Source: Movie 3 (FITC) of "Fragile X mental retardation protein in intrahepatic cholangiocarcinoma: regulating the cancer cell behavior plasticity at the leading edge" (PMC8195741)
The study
The authors examine FMRP in human tumour samples and in cholangiocarcinoma cell lines. They look at its amount, where it lies in the cell, and what changing its level does to cell migration and invasion.

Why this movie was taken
It is the control for movies of cells expressing FMRP fused to GFP. Living HuCCT cells, a human intrahepatic cholangiocarcinoma line, were transiently transfected with a vector carrying eGFP alone, not fused to FMRP, and seeded in fibronectin-coated chambers. Green (FITC channel) is eGFP; cells without visible green may be present but are not shown, as this version has no phase-contrast channel. Single panel, epifluorescence, 20× objective. Imaging began 24 h after transfection, with one image every 10 min for 12 h (72 acquisitions), played at 4 frames per second. The file has 71 frames, some of them repeats. No scale bar or clock is visible in the first and last frames.

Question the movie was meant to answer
How is eGFP alone distributed within the cells, and does that distribution change over time as the cells move or change shape?

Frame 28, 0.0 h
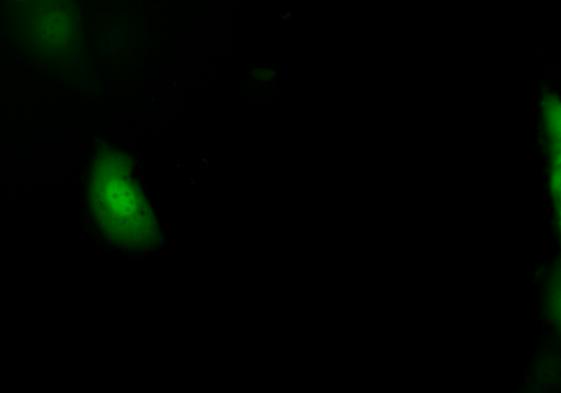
These HuCCT bile duct cancer cells can grip fibronectin through integrins and crawl by pushing out actin-driven protrusions while retracting elsewhere. FMRP, the protein under study, binds mRNAs and in neurons assembles into RNA granules that motors carry far from the nucleus (PMC10625159). The eGFP here has no such partner. At about 27 kDa it should pass nuclear pores by diffusion, so it reports where accessible volume lies. The control asks whether migration or shape change alone could produce granules or enrichment at the cell edge. The labels stretch time: images stated to be 10 min apart sit about 17 min apart on them.

The best-placed expressing cell fills its cytoplasm and nucleus with eGFP and fades toward its thin outer margin. It looks isolated, but the paired phase-contrast recording shows it at the corner of an island of mostly unlabelled cells. Its straighter, concave side is the border with one of them, so neighbours as well as its own cytoskeleton can shape it. Its nucleus is brightest, probably because the cell is thickest there and organelles displace cytosol elsewhere; in confocal sections of COS-7 cells, EGFP was equal in nucleus and cytoplasm (PMC2843706). Dark spots in the nucleus are probably nucleoli, and small ones in the cytoplasm vesicles. No bright granules or edge accumulation are evident. A much dimmer neighbour repeats the pattern, and expressing cells cut off by the field edge differ in intensity, as expected from unequal plasmid uptake.

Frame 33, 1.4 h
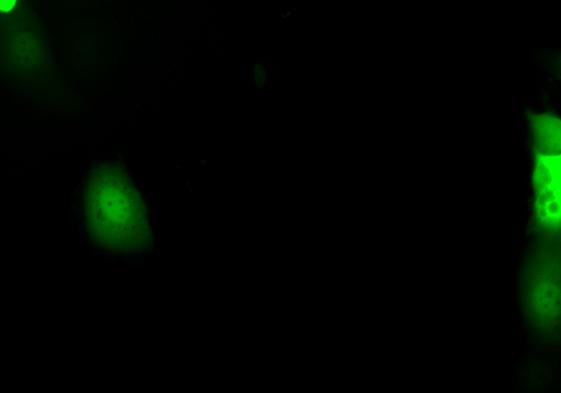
The HuCCT cells are crawling and changing shape, and eGFP stays dispersed through them. The corner cell goes from a crescent to a more compact oval as its tapered upper end shortens and its concave side fills out, while its nucleus shifts a little toward the opposite end. Its unlabelled neighbour, seen by phase contrast, shifts in nearly the same direction, so contraction of the cell itself and movement of the island may both contribute; the substrate moves much less. The dim cell above moves farther, toward the field edge, where a compact, intensely bright body appears beside it from 0.8 h, source unknown. On the opposite side, expressing cells at the front of a sheet of mostly unlabelled cells advance into open space, probably by integrin-based traction.

One advancing cell is intensely fluorescent, riddled with round spaces that exclude eGFP, probably large vacuoles, and meets its neighbour along a sharp boundary. Its apparent brightening comes largely from more of the cell entering view, so it need not mean new expression or redistribution. Its brightest area is saturated, so nucleus and squeezed cytosol cannot be told apart there. The compacting cell still has a brighter nucleus and no edge enrichment, supporting eGFP as a volume reporter.

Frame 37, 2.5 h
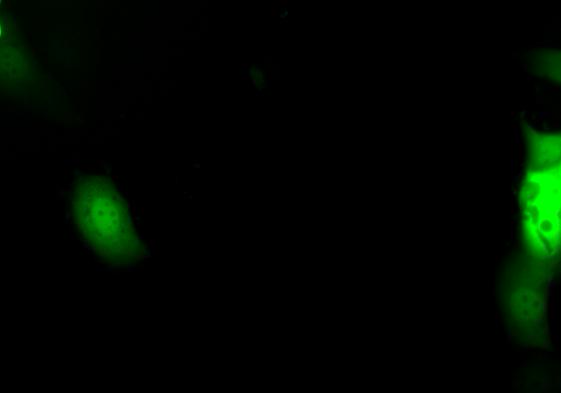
The HuCCT cells keep crawling and reshaping, each by a different distance, and eGFP still follows accessible volume. The corner cell briefly pushes out its tapered upper end again, then blunts it and narrows, with its opposite end drawn into a short point. The earlier shortening was therefore one phase of an extension-retraction cycle, set by its own actin and adhesions, by push and pull from the unlabelled cells against it, or both. The point lies where the cell's free margin meets its neighbour, and the neighbour's nucleus shifts the same way. The cell's nucleus remains brightest and its tips dim.

The cells on the opposite side advance while still touching. The uppermost ends in a stretched corner with a concave upper border; phase contrast shows unlabelled cells there, so its outline is probably set partly by contact as well as by tension between adhesions. The lowest tapers as its far side comes into view. In the vacuolated cell, two round eGFP-excluding spaces lie side by side, then one remains round near a long dark slit. A vacuole may have been squeezed or fused, but the imaging interval cannot distinguish these. Such remodelling redistributes cytosol without eGFP binding anything, although saturation hides finer structure in this cell.

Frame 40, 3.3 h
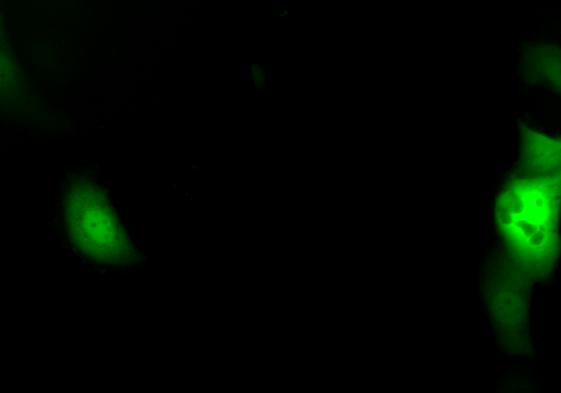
The vacuole-bearing HuCCT cell keeps crawling into open space as its front bulges forward and its far side spreads along the lower neighbour. Phase contrast shows that front as a tall, refractile dome, so the cell thins unevenly rather than flattening as a whole. The neighbours advance with it, and the lowest cell carries its nucleus along, so their contacts probably persist while adhesions turn over.

As this cell spreads, its cytoplasm dims and a bright body with a small dark spot stands out. Phase contrast confirms it as the nucleus with a nucleolus, and the vacuoles indent it. Thinner cytoplasm probably explains the contrast, rather than eGFP newly entering the nucleus. The slit disappears early, then the vacuoles crowd beneath the nucleus into an irregular cluster; fusion and compression both remain possible.

The corner cell re-extends a dim, tapered upper end, moves with its unlabelled neighbour, and keeps its lower point at the junction between the two, where contact probably holds it. Neither cell develops eGFP granules or edge enrichment, despite marked reshaping.

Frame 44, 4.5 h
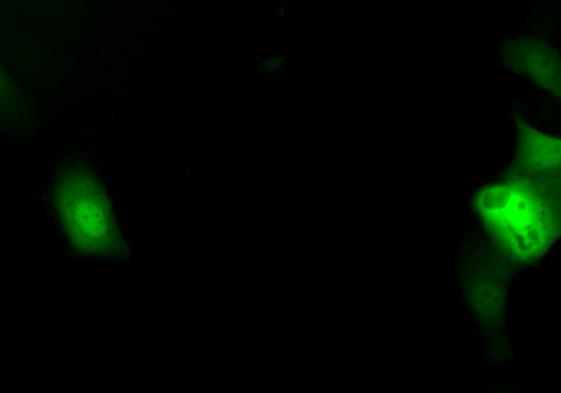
The vacuole-bearing cell keeps moving into open space and pulls in the lower side it had spread along its neighbour, probably by coupling traction at the front to myosin-driven contraction behind. Its lobed front vacuoles resolve into one large space by about 3.9 h, consistent with fusion or with overlapping vacuoles shifting, and this then changes shape inside a beak-like front that phase contrast shows as a tall, refractile dome. The vacuoles beneath the nucleus also remodel: one bulges near the lower edge at 4.2 h, then they form an irregular cluster. The bright rim around the front vacuole is probably cytosol squeezed against the membrane, a volume effect that could mimic edge enrichment.

The lower neighbour tapers into a tail as its nucleus moves along, and the uppermost cell brings its nucleus into view. The corner cell broadens, then narrows its upper end as its nucleus moves outward and back toward that end. This is real movement: the substrate shifts several times less, and the nearby specks that move with the cell belong to its unlabelled neighbour. No eGFP granules appear in the cells followed despite this reshaping.

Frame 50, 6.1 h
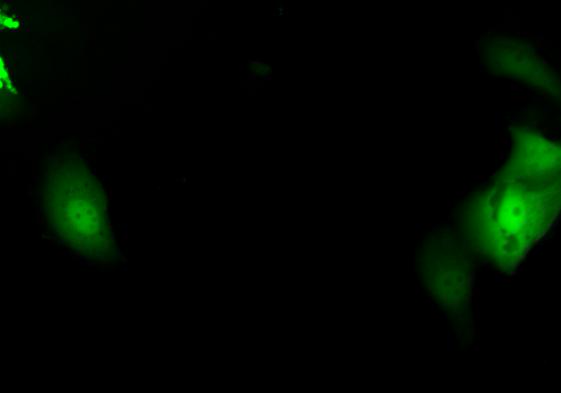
The vacuole-bearing HuCCT cell spreads a broad, thin margin beyond its former beak, probably by actin-driven protrusion with new adhesions, and tapers to a point at its lower end. Its front vacuole rounds up, then between 5.6 and 5.8 h is reduced to narrow gaps beside the nucleus. In phase contrast the refractile dome over it flattens in the same step, so cell height and vacuole collapse together. The lower pair gives way to a single round space at 5.6 h, which then shrinks. Fusion, flattening and fluid loss are all possible. As cytosol thins and the vacuoles recede, the cell dims and its nucleus stands out as a smooth oval. The new margin is dim, without eGFP enrichment.

The lower neighbour widens at its front, carries its nucleus forward and shortens its tail, while the corner cell broadens and re-tapers with little net travel.

Intensely bright material comes back into view at the opposite field edge from 4.7 h, after brief appearances there at 0.8-2.0 and 3.6 h. It is elongated at 5.6 h and clumped by 6.1 h, among the living cells of the island. A compressed or dying cell, or bright contents of living cells, could explain it; it is not evidence of granules forming in the cells followed here.

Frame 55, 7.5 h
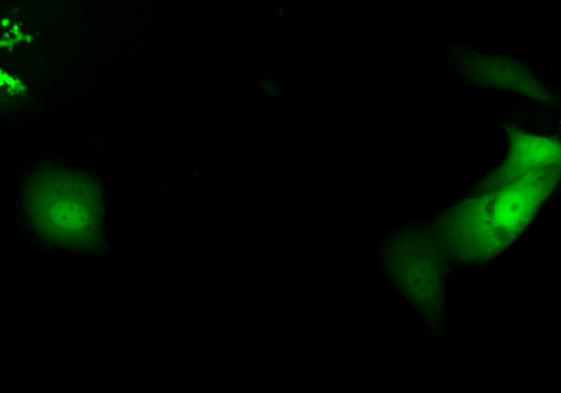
The vacuole-bearing HuCCT cell lengthens along its direction of travel, pushing its dim front beside the advancing lower neighbour while its nucleus hardly moves. Protrusion is therefore outrunning nuclear transport here, whereas the neighbour carries its nucleus forward and shortens its tail. The lengthening cell's lower point blunts at about 6.7 h and is later absorbed into a smooth margin, which phase contrast shows to be a border with unlabelled sheet cells, so their pressure may straighten it as much as its own cortical tension. Its vacuoles persist as changing gaps around the nucleus. Shifting bands at the upper neighbour's border probably mark overlapping cell sheets, which can alter eGFP brightness without redistributing the protein.

The corner cell withdraws its upper end and spreads sideways. Its nucleus shifts the same way and becomes more oval, and its lower point shortens, so that presumed anchor was not permanent. Its total eGFP stays within about 5% as it spreads, so its slight dimming reflects thinning. eGFP still fades toward the margins, with no granules in these cells.

The intensely bright clumps now appear as rounded fragments. In phase contrast they overlie vesicle-filled regions of flat cells with intact nuclei, so bright bodies inside or on living cells fit better than a free dying cell, although they may be its remains.

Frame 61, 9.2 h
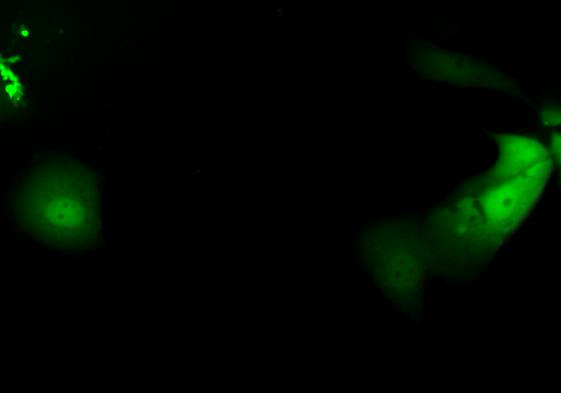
The expressing HuCCT cells move as part of a cohesive sheet: two more come into view behind the leading cells, and phase contrast fills the apparent gaps with unlabelled cells. The uppermost cell draws its stretched corner into a thin strand by 8.4 h, then shortens it. The strand reaches the rim of an unlabelled cell, so it is probably a tether at a contact, though a retraction fibre remains possible. The elongated dim cell above advances farther, trailing a long, thin tail.

The vacuole-bearing cell spreads its front further and dims there from about 8.9 h, probably as its lamella thins, while its nucleus shifts only modestly. Its vacuoles beneath the nucleus become one round space at 8.7 h, which is gone by 8.9 h; collapse, fluid release or displacement are possible. Small bright patches then appear ahead of the nucleus. The clearest, about 1.6 times as bright as its surroundings at 9.2 h, coincides with a small refractile body in phase contrast. It is probably a discrete structure holding, surrounded by or optically brightening eGFP, so absence of puncta can no longer be claimed for this cell.

The corner cell broadens into a dim fan, its straighter edge being the border with its unlabelled neighbour. Its total eGFP is unchanged, as expected if dimming is thinning, and there is no edge enrichment.

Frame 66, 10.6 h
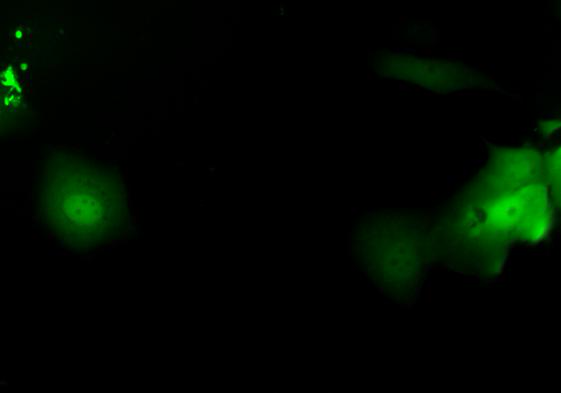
An unlabelled neighbour rounds up against the vacuole-bearing HuCCT cell and dents it. Phase contrast shows this neighbour as a flat cell that draws in and turns refractile by 9.8 h, then almost spherical by 10.6 h, probably entering mitosis; in MDCK layers, mitotic cells deform adjacent cells as they round (PMC4696517). The vacuole-bearing cell spreads into the freed space: from 9.8 to 10.3 h its rear flank bulges beside its nucleus, and the deep notch between this lobe and its lower corner is where the round cell sits. By 10.3 h eGFP is conspicuously bright at the lobe's rim, directly against the round cell, and by 10.6 h slightly so at the corner, the first clear edge brightening here. Cytosol piled or folded against a tall neighbour probably explains it. Bright edges in FMRP-GFP cells would therefore need correction for thickness; selective eGFP retention seems unlikely but is not excluded.

The main patch ahead of the nucleus weakens at 10.0 h but stays close to the refractile material beside the vacuole, so it behaves as a lasting structure rather than chance folds of cytosol.

The corner cell moves toward the group: it extends a corner by 9.8 h, then its nucleus follows and its rear withdraws. Its unlabelled neighbour's nucleus moves about as far the same way, so the island shifts together. The dim cell above advances and its tail shortens.

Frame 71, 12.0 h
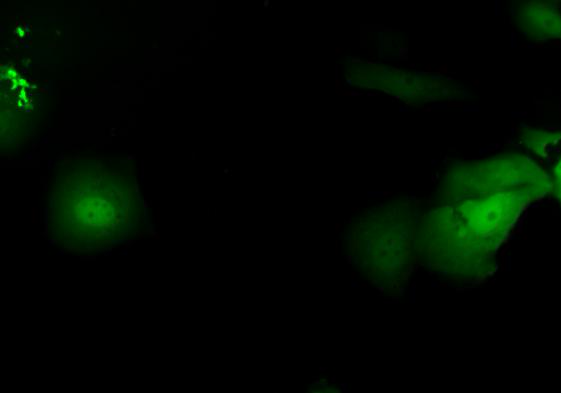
The unlabelled neighbour appears to divide, and the vacuole-bearing HuCCT cell is reshaped around it. In phase contrast one round body at 10.9 h is two at 11.2 h, five image intervals (50 min as stated) after it looked rounded at 9.8 h. Meanwhile the lobe's rim brightens further at 10.9 h, pulls in as a bright mass beside the nucleus at 11.2 h, and by 11.4 h gives way to a smooth concave edge. That edge is the border with one respreading daughter, so the daughter's advance probably shapes it together with the cell's own contraction. The rim brightness disappears with the lobe, while the front becomes brighter and more sharply bounded by 11.7 h. Thickening during contraction, followed by cytosol flow forward, explains this better than eGFP retention at the edge. The bright patch beside the vacuoles persists near its refractile body.

The upper neighbour loses its pointed corner and spreads forward, while its rear tapers toward a follower. The dim cell above keeps advancing, and another expressing cell enters behind it. The corner cell and its unlabelled neighbour both shift toward the group while the substrate stays nearly still.

Over the sequence, eGFP mostly follows cell volume, without persistent edge enrichment in the cells followed. Shape change, even when a neighbour imposes it, can nevertheless brighten an edge transiently, and one cell keeps a local patch.

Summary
The HuCCT cells move on fibronectin, probably by coupling actin protrusion and integrin adhesion at the front to myosin contraction behind. eGFP spreads through cytosol and nucleus, reporting where accessible volume lies. The paired phase-contrast recording shows that unlabelled cells surround the visible ones: the apparently isolated cell is the corner of an island, and the group opposite is the front of a sheet. From 0 to 2.5 h, the corner cell compacts from a crescent to an oval while sheet cells advance. By 6.1 h, the vacuole-bearing cell has spread a broad, dim margin as its front dome and vacuole collapse. By 9.2 h, it has stretched beside its neighbour, and the corner cell has spread into a fan. The island shifts toward the sheet by 10.6 h. From 9.8 h, an unlabelled cell rounds against the vacuole-bearing cell and appears to divide by 11.2 h; that cell raises a bright-rimmed lobe, then withdraws it as a daughter spreads alongside. Times are as labelled; at the stated 10 min per image this sequence lasts about 7.2 h, not 12.

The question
The movie answers partly: clearly at whole-cell scale, less so for fine structure. eGFP alone is diffuse in cytoplasm and nucleus, brightest over the nucleus, dim at thin margins and excluded from vacuoles and probable nucleoli. The corner cell keeps this pattern while its area grows by about 30%; its total eGFP varies by only about 6% and its nucleus dims by about 17%, as thinning predicts. A companion FMRP-GFP cell (Movie 1) differs plainly: its nucleus is dark and its cytoplasm and tail contain bright puncta. Two cautions remain. The lobe's rim at 10.3-11.2 h shows that contact and thickness can brighten an edge. A bright patch beside a refractile body, from 8.9 h to the end, shows that eGFP signal alone is not always free of local spots. Few cells, saturation in the brightest cell until 5.3 h and at the rim from 10.9 to 11.2 h, no volume marker and 20× epifluorescence leave small puncta or weak edge retention untested.

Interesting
One strongly expressing cell carries large eGFP-excluding vacuoles that remodel, flatten or empty over hours while it crawls, leaving refractile material beside its nucleus. They could be macropinosomes, swollen endolysosomes or transfection stress. I am confident they remodel, but not of their identity; dextran uptake, LAMP1 labelling and untransfected controls would test this.

A probable division of an unlabelled cell coincides with, and fits, the dent and bright rim in its expressing neighbour. In MDCK layers rounding cells deform their neighbours (PMC4696517). Cause is likely but seen once; a histone marker with a membrane or volume dye over many divisions would test it.

Intensely bright material appears at the field edge from 0.8 h, fragments by 7.5 h, and then overlies vesicle-rich regions of living cells. Epithelial cells can engulf apoptotic cells (PMC5712531), so engulfed remains are possible, as are aggregates or bright vesicles made by the cells themselves. Annexin V, a pH-sensitive dye and confocal sections would distinguish them.

